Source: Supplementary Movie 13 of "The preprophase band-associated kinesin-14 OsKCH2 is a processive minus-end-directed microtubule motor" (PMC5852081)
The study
The authors purify rice (Oryza sativa) kinesin-14 motors of the KCH family, OsKCH1 and OsKCH2, from bacteria and test in vitro how they interact with microtubules and which parts of the protein matter. One part of interest is CC2, a predicted coiled-coil just after the motor domain.

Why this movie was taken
It is a single-molecule test of a chimera, GFP-OsKCH1/KCH2, which is OsKCH1(292-744) with its own CC2 replaced by that of OsKCH2. No cells are present. Microtubules (red, HiLyte 647) are fixed to a coverslip and polarity-marked: dim along their length, with a brighter segment at the plus end; the arrowhead marks a plus end. Green is GFP on the motor molecules, diluted in buffer with 1 mM ATP. TIRF microscopy. Three stacked panels of the same field: red channel (top), green channel (middle), merge (bottom). The printed clock (min:sec) runs from 00:00 to 01:00 over 260 frames, so about 0.23 s per frame (inferred). Scale bar 5 µm.

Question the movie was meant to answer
How do individual chimeric motor molecules behave on single microtubules, and if they move, in which direction and how far?

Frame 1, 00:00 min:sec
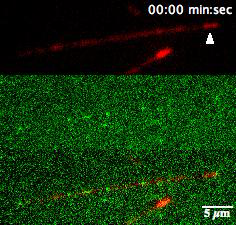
This is a reduced transport system with two working parts: stabilised-looking microtubule tracks on glass, and dilute GFP-tagged kinesin-14 motors that can bind them from solution and burn ATP. Kinesin-14s generally step or stroke toward the minus end, but many known members, as single dimers, let go after one stroke, because nothing coordinates their two heads to keep one attached. Plant KCHs also carry a calponin-homology domain for actin, outside the motor-containing fragment probably used here. In this chimera, OsKCH1 keeps its motor domain but receives OsKCH2's CC2, the predicted coiled-coil just after it. That coil may govern how the heads are paired or coordinated, so the test is whether swapping it alters binding time or allows sustained stepping.

The motors are already engaging the track: several faint GFP spots stand above the diffuse background, and in the merge they fall along the roughly 33 µm microtubule, with perhaps one near its marked plus end. Minus-end-directed motion would carry them away from the arrowhead, toward the dim far end. One frame cannot separate walking from static binding, one-dimensional diffusion or brief encounters, and the faintest spots are hard to tell from noise. Their displacement over time will decide.

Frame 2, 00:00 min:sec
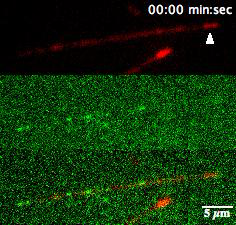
Within less than a second, some motors stay bound while others come and go. Three GFP spots, one about midway along the microtubule and two nearer its minus end, persist in essentially the same places, so these molecules are probably held through repeated ATP cycles or in a strongly bound state. Any shift is within localisation error. At the submicron-per-second speeds typical of kinesin-14s, walking would hardly show yet, so this does not argue against processivity.

A spot between the midpoint and the minus-end half has faded, through release, bleaching or blinking. Near the minus end, signal strengthens into two neighbouring spots. Fresh binding or fluctuation could explain this, and it is too early to call it arrival by transport.

One correction: not all spots lie on the track, since one persists beside it, probably a motor stuck to glass, so immobility alone does not prove microtubule binding. The possible plus-end spot is no longer distinct.

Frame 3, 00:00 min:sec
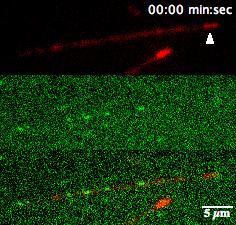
The motors flicker on the track while a core set stays bound, and a fraction of a second is too short to show slow transport. The mid-track molecule and one toward the minus end hold position to within localisation error. A third, between them, has its brightest point perhaps 0.3 µm closer to the minus end. That is the direction expected for a kinesin-14, but the spot was broad before, so a refocused centre, loss of one of two overlapping molecules or a short diffusive slip would look the same.

The spot that faded between this one and the mid-track motor is brighter again at the same place. It had dimmed rather than vanished, so this is probably one bound molecule whose GFP flickers, not a fresh landing.

At the minus end, one of the paired spots has weakened, so there is no accumulation there. The motor beside the track is dimmer but still detectable, which fits photon noise or GFP flicker in a molecule adsorbed to glass.

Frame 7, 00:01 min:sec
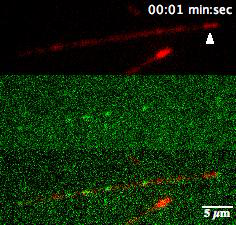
At least one motor appears mobile on the lattice. The mid-track molecule, steady until now, lies about 0.4–0.6 µm closer to the arrowhead, shifting over roughly a second while the microtubule stays fixed. This is opposite to a kinesin-14's expected minus-end direction, so a loosely held motor diffusing along the lattice is the likeliest explanation. Release and rapid rebinding nearby could look similar, and one small, noisy displacement does not show plus-end stepping.

The motor with the apparent minus-end shift does not return to its starting place. Averaged over this second it lies a further 0.1 µm or so minus-ward, too little to call walking but compatible with slow steps. The spot between it and the mid-track motor dips and recovers at the same place, so GFP flicker is likelier than a second landing. The pair near the minus end brightens briefly, then one member fades, with no lasting accumulation there.

The motor beside the track stays in place, which fits adsorption to glass.

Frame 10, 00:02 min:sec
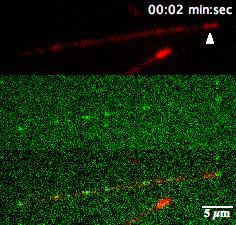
A fresh motor lands in the minus-end half while the others stay bound. Over about 0.7 s the mid-track molecule flickers but keeps within about 0.2 µm, so its earlier shift toward the plus end did not continue. This fits a brief diffusive slip or a rebinding better than plus-end stepping. The two motors between it and the minus-end half also hold position within localisation error. At 0.1–0.2 µm/s either would have moved only about 0.1 µm, so this interval cannot tell slow stepping from stable attachment.

Nearer the minus end, GFP becomes distinct about 6 µm from that end, on lattice that was almost dark before. The nearest motor is about 2 µm plus-ward and is still detectable, though dimmer, on its own site. It cannot have supplied the new spot, so a separate landing from solution is likelier.

GFP at the extreme minus end strengthens, dims and strengthens again, and weak signal recurs at the plus tip. No motor is seen walking to either end.

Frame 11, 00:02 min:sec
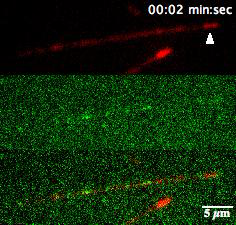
Binding remains a mix of long-held motors and brief encounters, and a quarter of a second is too short to reveal slow transport. The motor in the minus-end half brightens and is still attached; one brighter frame could be GFP flicker or a second molecule beside it. Its neighbour toward the plus end dims in place, which looks like blinking or noise.

The mid-track motor's signal is elongated, with its brightest part perhaps 0.4–0.6 µm closer to the plus end. Two molecules side by side, or loose attachment with short diffusive excursions, would both fit better than stepping.

On the minus-end side of this pair, the newly landed motor stays bound though dimmer, and plus-ward of the pair another weak signal appears, possibly a fresh landing. Motor signal at both microtubule ends weakens, so neither end is accumulating motors. The motor beside the track persists, again consistent with adsorption to glass.

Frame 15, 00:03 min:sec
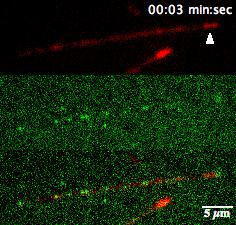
The long-held motor in the minus-end half is now edging toward the minus end. Its average position lies about 0.3 µm further minus-ward than a second ago and nearly 0.5 µm from where the movie opened, about 0.15 µm/s. A stationary motor on its minus-end side supplies a reference: the gap between them has narrowed from about 3 µm to about 2.5 µm, so stage drift is excluded. The track is still short and the spot looks double at times, so biased-looking diffusion or two overlapping molecules remain possible.

The stationary neighbour has been on its site from the start, so it is a long dwell rather than a new arrival. The motor that landed further minus-ward stays bound and becomes clearer; it walked in from nowhere visible.

The mid-track motor's brightest part merely returns near its earlier site, which fits loose attachment or localisation error. GFP at the extreme minus end flickers in place, and weak signal recurs at the plus tip. The motor beside the track persists.

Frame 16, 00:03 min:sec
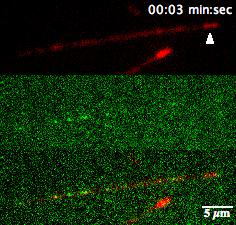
The mid-track motor is lost from its site within one frame. No clear signal remains there, and no bright new spot appears on either side, so it probably released, bleached or entered a dark GFP state. Its neighbour nearer the long-held motor stays bound at almost unchanged brightness, so this is the loss of one molecule rather than a general thinning.

The plus-tip signal and the minus-end motor weaken somewhat. The motor beside the track dims but is still just detectable, so this is flicker in an adsorbed molecule rather than loss.

The long-held motor and the two spots between it and the minus end remain, each within about 0.15 µm of its previous site. Slow walking would move a motor only a few hundredths of a micrometre in this time, so their apparent stillness says nothing against the long-held motor's creep. Their persistence does argue against a loss of focus or illumination.

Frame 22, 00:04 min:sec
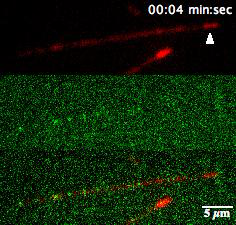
The long-held motor keeps creeping toward the minus end, by about 0.2 µm over 1.4 s. This continues its earlier drift: its gap to the stationary neighbour, about 3 µm at the start and 2.5 µm a moment ago, is now about 2.2 µm, near 0.15 µm/s overall. A consistent direction against a fixed neighbour favours slow stepping over free diffusion. The farther motor, which landed at about 2 s, lies about 0.1–0.2 µm minus-ward, within error on its own.

The motor at the extreme minus end stays on one site, with nothing walking into it, so it probably bound there directly. The motor beside the track flickers but remains in place.

The former mid-track motor does not return to its site. A motor lights up about 1 µm minus-ward of it, still plus-ward of the midpoint, and holds there for the rest of the interval. It could be the same molecule rebound after a jump or a fresh landing; the frames cannot say which. A fainter motor also sits briefly in the plus-end half without moving.

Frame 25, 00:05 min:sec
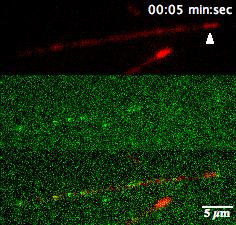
The long-held motor's creep is too slow to see in 0.7 s, while GFP just plus-ward of the midpoint strengthens. The long-held motor and its two minus-ward neighbours each stay within roughly 0.2 µm, but the long-held one is again slightly minus-ward, leaving about 2.1 µm to its stationary neighbour. The spots flicker out of step: the farthest brightens as the long-held motor dims, and the latter then returns. A focus change would affect them together, so GFP blinking or photon noise is likelier than repeated release and rebinding. The motor at the minus end weakens and recovers without a visible arrival.

Just plus-ward of the midpoint, the motor that appeared at about 4 s is joined by signal on its minus-end side, so GFP extends for perhaps 1.5 µm along the lattice. Two or more neighbouring motors would explain this shape better than one stepping molecule, because the first motor holds its site.

The glass-adsorbed motor about 2 µm beside the track brightens in place.

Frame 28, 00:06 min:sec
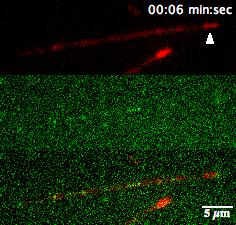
The motors in the minus-end half dim over about 0.7 s, but the long-held one has kept its minus-ward course. Averaged over this interval it lies about 0.8 µm from its opening position, reached in about 6 s, while the track has not moved. The farther motor, bound since about 2 s, is now about 0.4 µm minus-ward of its landing site, near 0.1 µm/s, so a second molecule may be stepping slowly. Each shift within this interval alone is below localisation error.

The stationary motor between them first brightens and broadens toward the minus end, then drops close to background. A brief second landing alongside or a diffusive slip could explain the broadening; the drop could be release, bleaching or a dark GFP state.

The minus-end motor weakens without any arrival. A small focus or illumination drop may contribute, although the motors just plus-ward of the midpoint stay bright, one holding its site and another about 1 µm minus-ward of it.

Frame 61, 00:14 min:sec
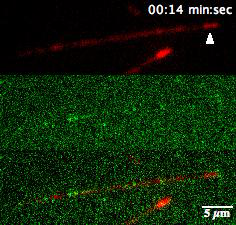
Several motors walk slowly toward the minus end at once, so this chimera takes sustained minus-end runs. The long-held motor covers about 1 µm in 7.5 s, fast for the first 3 s and then slower, closing on its stationary neighbour from about 2 µm to 1 µm. The farther motor beyond that neighbour moves about 0.9 µm the same way, near 0.12 µm/s. Just plus-ward of the midpoint a pair of motors creeps too: the leading one by about 1.1 µm, the trailing one by about 0.5 µm. All shifts share one direction, whereas the stationary neighbour, another fixed spot nearer the midpoint and the motor adsorbed beside the track do not move. That excludes stage drift and argues strongly against free diffusion. Stepping repeatedly without letting go needs the two heads to be coordinated in some way.

The stationary neighbour drops and recovers in place, probably by blinking. The long-held motor brightens near 9–11 s, perhaps because two close molecules merge or a second lands. Other motors bind briefly, including one just plus-ward of the long-held motor near the end.

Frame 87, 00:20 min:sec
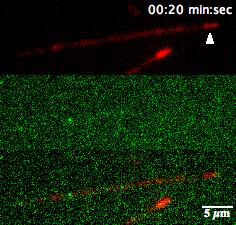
The long-held motor covers its last micrometre and reaches its stationary neighbour's site by about 17 s, completing a run of nearly 3 µm since the movie opened. The two spots become one, and that site is then roughly 40% brighter than the neighbour was alone, as expected if the walker joins it there; GFP flicker prevents a firm count. No spot emerges on the minus-end side yet, so the walker has probably paused or let go.

The other walks continue. The farther motor moves another 0.6 µm minus-ward. Of the pair plus-ward of the midpoint, the trailing motor moves about 0.7 µm and is lost near 20 s, while the leader moves about 0.5 µm and then nearly stops. These are two parallel slow runs, not scattered landings. The faint motor plus-ward of the patch disappears, a brief encounter.

The motor beside the track, steady until now, is lost at about 17 s, by bleaching or desorption. GFP at the extreme minus end flickers on one site without an arrival by walking.

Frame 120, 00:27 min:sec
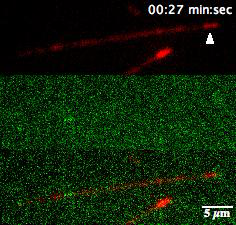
One motor stays locked to its site near the minus end, and at about 26 s another motor moves out from it toward the minus end. The fixed spot keeps within about 0.2 µm for 7 s, dimming near 22 s and recovering in place. Then its signal broadens and splits, with a second spot about 0.8 µm minus-ward by 27 s. The earlier walker may have paused here for about 9 s and resumed, beside a molecule that never moves. A fresh motor landing next to the site would look the same.

Elsewhere the runs end. The farther walker is lost near 23 s after about 2.2 µm in 20 s, still almost 4 µm short of the minus end, so it released or bleached rather than reaching it. The remaining motor just plus-ward of the midpoint hardly advances and fades out by about 27 s.

A spot about 6 µm plus-ward of the fixed motor brightens near 23 s and fades after 26 s. It lies where GFP has flickered since the start, so it is another stationary site. The minus-end signal flickers without accumulating.

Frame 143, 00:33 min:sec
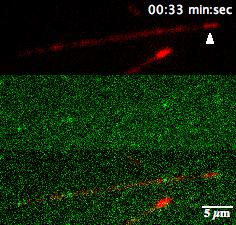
Three motors now creep toward the minus end in different parts of the lattice. In the plus-end half, a motor lands near 30 s about 6 µm from the marked plus-end segment and moves roughly 0.45 µm minus-ward by 33 s, near 0.17 µm/s. In the minus-end half, a fainter motor 4 µm plus-ward of the fixed spot travels about 0.6 µm the same way, near 0.13 µm/s. The motor that separated from the fixed spot edges another 0.3 µm or so away from it. These share a direction while the microtubule and the fixed spots do not move, so slow stepping explains them better than diffusion.

The fixed motor near the minus end stays within about 0.2 µm and dims at times. GFP at the extreme minus end flickers and finishes clearer, without any motor walking in. A motor also binds the shorter microtubule from about 30 s and stays without clear movement. A signal near the midpoint at about 32 s is only brief.

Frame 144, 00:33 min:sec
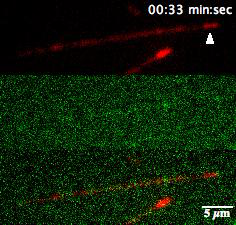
The motor in the plus-end half does not extend its possible minus-ward creep. Over this fraction of a second, its GFP becomes weaker and more diffuse but stays within about 0.2 µm of its site. At 0.2 µm/s it would have moved less than localisation error, so this neither supports nor rules out slow stepping. It shows only that the motor is probably still bound.

The held motor near the minus end and the signal at the extreme minus end both sink almost to background. Both have faded and recovered in place before, so blinking or photon noise is as likely as release, and one dim frame cannot tell them apart. Because all three signals weaken together, a slight focus or illumination drop could also contribute. Weak GFP at the plus tip is barely above noise, and no motor is seen travelling to it.

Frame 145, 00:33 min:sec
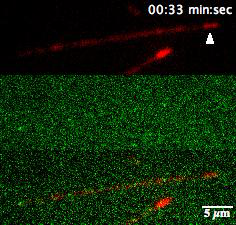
The motor in the plus-end half dims further but remains bound. Its GFP is still clearly above background within about 0.2 µm of its site, and no separate spot appears minus-ward. Over a quarter of a second its slow minus-end stepping could not show, so this frame neither supports nor weakens it.

At the extreme minus end, GFP strengthens again on the same site, and the held motor nearby is faintly detectable at its usual place. Both were probably bound but dim a moment ago, so blinking or photon noise fits better than release. The plus-half walker was over 20 µm away and cannot have supplied the minus-end signal. Because signals now change in opposite directions along one fixed microtubule, the focus or illumination drop I suggested earlier cannot by itself explain the plus-half motor's dimming. Weak signal at the plus tip also sinks toward background.

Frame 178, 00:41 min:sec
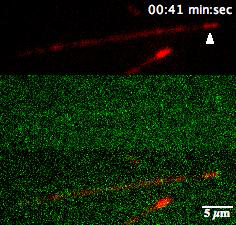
Slow minus-end walking is now plain in several motors. One lands just plus-ward of the midpoint at about 34 s and moves steadily for about 0.7 µm, near 0.1 µm/s, until it fades at 41 s. The plus-half motor that landed near 30 s also stays on the track: it advances to about 35 s, slips back about 0.2 µm, is bright at 37 s, then moves minus-ward again. By 41 s it has gone about 1 µm from its landing site, so small backward slips or localisation error interrupt the run without ending it. It is a separate molecule, about 5.5 µm from the other.

In the minus-end half, the faint motor that left the fixed spot adds about 0.7 µm, near 0.1 µm/s, and is now roughly 2 µm from it. Faint signals elsewhere in the plus-end half may drift the same way but are close to noise.

The extreme minus-end motor and the fixed motor nearby fade and return in place. Plus-tip signal flickers at a low level with no visible arrival. A spot at 36 s beside the shorter microtubule lies off it, probably on glass.

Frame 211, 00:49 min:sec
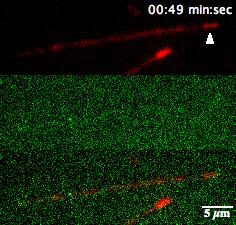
The plus-half walker completes its run while other motors land and stay still. It moves a further 0.5 µm minus-ward and is lost at about 45 s, having covered roughly 1.6 µm in 14 s. Its loss mid-lattice fits release or bleaching.

At about 42 s, GFP lights up about 6 and 10.5 µm from the minus end. The nearer flash lasts just over a second and falls on the path of the faint motor that left the fixed spot, so it is either that walker brightening or a second motor landing beside it. A weak signal then continues minus-ward, perhaps 0.7 µm by 47 s. The farther motor stays within about 0.2 µm until about 46 s, then is lost: a long dwell without stepping on the same lattice where others walk. Another brief dweller sits about 4 µm from the plus tip.

The spot about 2.5 µm minus-ward of that lost motor, clear at 47 and 49 s, is the fixed one that has stayed there throughout. Minus-end GFP flickers in place without accumulation.

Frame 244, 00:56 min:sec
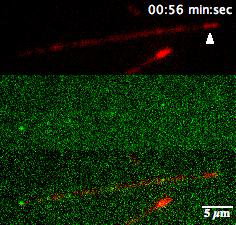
New motors land and creep toward the minus end, while GFP at the extreme minus end flares in place. In the plus-end half, one appears near 51 s about 4 µm from the plus tip and moves about 0.5 µm minus-ward until it is lost near 54–55 s. Close to the midpoint another lands at about 54 s and has moved about 0.3 µm the same way by 56 s. Both move near 0.15–0.2 µm/s. A faint motor about 4.5 µm from the minus end, near where the earlier faint walker would be, edges another 0.3 µm toward that end from about 53 s. The shifts are short, but they repeat the direction and pace of the longer runs.

The minus-end signal flickers on its one site and is compact and bright at 56 s. Nothing walks into it, so a second molecule landing or GFP flicker explains the flare. The fixed motor about 8 µm plus-ward keeps its site, dimming and recovering, and is weak by the end. A motor near the plus-half walker's old path at 55–56 s appears without a traceable approach, probably a separate landing.

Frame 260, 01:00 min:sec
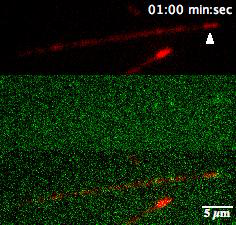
The movie ends with two motors still showing the slow minus-end creep. The one near the midpoint moves about 0.3 µm more and is lost near 59 s, after about 0.7 µm in all. The faint motor about 4 µm from the minus end, brightest around 56–58 s, stays on the lattice and edges another 0.3 µm minus-ward without reaching that end.

The flare at the extreme minus end subsides by 57 s to its usual flickering level and is lost in background only in the final moments. The fixed motor 8 µm plus-ward, on its site for nearly the whole minute, is lost near 57 s. Blinking, bleaching or release fit both. The plus-half motor is gone by 57 s, and faint signals near its old site at 60 s have no track linking them to it.

Over the minute, single motors repeatedly walk toward the minus end at about 0.1–0.2 µm/s for 4 to 20 s, covering about 0.5 to 3 µm, and none clearly walks toward the plus end. The chimera is therefore processive in 1 mM ATP, though slow. In the study's companion movie, OsKCH1 with its own CC2 shows only brief or stationary binding, so OsKCH2's CC2 probably supplies what sustained stepping needs.

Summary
Purified chimeric kinesin-14 motors bind fixed microtubules from solution in 1 mM ATP, and many then walk slowly toward the minus end. From 00:00, the long-held motor in the minus-end half moves steadily minus-ward and by about 00:17 reaches a stationary spot nearly 3 µm away. A second motor, which landed at 00:02, covers about 2.2 µm by 00:23. Two more, just plus-ward of the midpoint, each move 1–2 µm between about 00:04 and 00:27. Later walkers run at 00:30–00:45 (about 1.6 µm, plus-end half), 00:34–00:41 (0.7 µm) and 00:54–00:59 (0.7 µm), and a faint one leaves the stationary spot near 00:26. Other motors stay on one site for seconds, and a few spots, including those at the minus end and near 8 µm from it, do so for most of the minute. Runs end mid-lattice by release or bleaching; no walker is seen to reach the minus end, and none accumulates there.

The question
Individual chimeric motors move processively toward the minus end, away from the arrowhead. Traced through consecutive frames, the walkers average about 0.08–0.19 µm/s, last about 4–20 s and cover about 0.5–3 µm; bleaching and dim GFP make these lower limits. If each step is the 8 nm usual for kinesins, 1 µm is over 100 steps. The microtubule and stationary spots do not drift, and no such movement occurs beside the track. Small plus-ward shifts look diffusive or like localisation error. In the study's companion movies, OsKCH1(292-744) shows only brief or stationary binding and is described as nonprocessive, whereas OsKCH2(289-767) makes runs of roughly 5–14 µm at about 0.05–0.1 µm/s. Giving OsKCH1 the CC2 of OsKCH2 therefore appears enough to confer sustained stepping. One track cannot show whether its run length matches OsKCH2's, and how CC2 does this is not visible here; head coordination or an extra microtubule contact are guesses.

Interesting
First, walking and immobile motors share one lattice, most clearly from 00:06 to 00:27. The immobile ones may be inactive, tightly bound or stuck to the nearby glass. Confidence is high that both behaviours exist, low on the cause; compare ATP, ADP and AMPPNP.

Second, a walker arrives at a stationary spot at 00:17, the site becomes about 40% brighter, and a motor leaves it minus-ward near 00:26. The walker may have paused at an obstacle and then passed it, or a new motor may have landed. Confidence is low; two-colour motors would decide.

Third, weak GFP at the plus tip is present at a nearly constant level all through the minute, as are several spots off the track. It is therefore better read as a stationary deposit than as motors delivered to or repeatedly binding the plus end. The spot beside the track stays on its site until 00:17 and is then lost at once, by bleaching or desorption; if by bleaching, some runs end early for the same reason. Confidence is moderate; vary laser power.

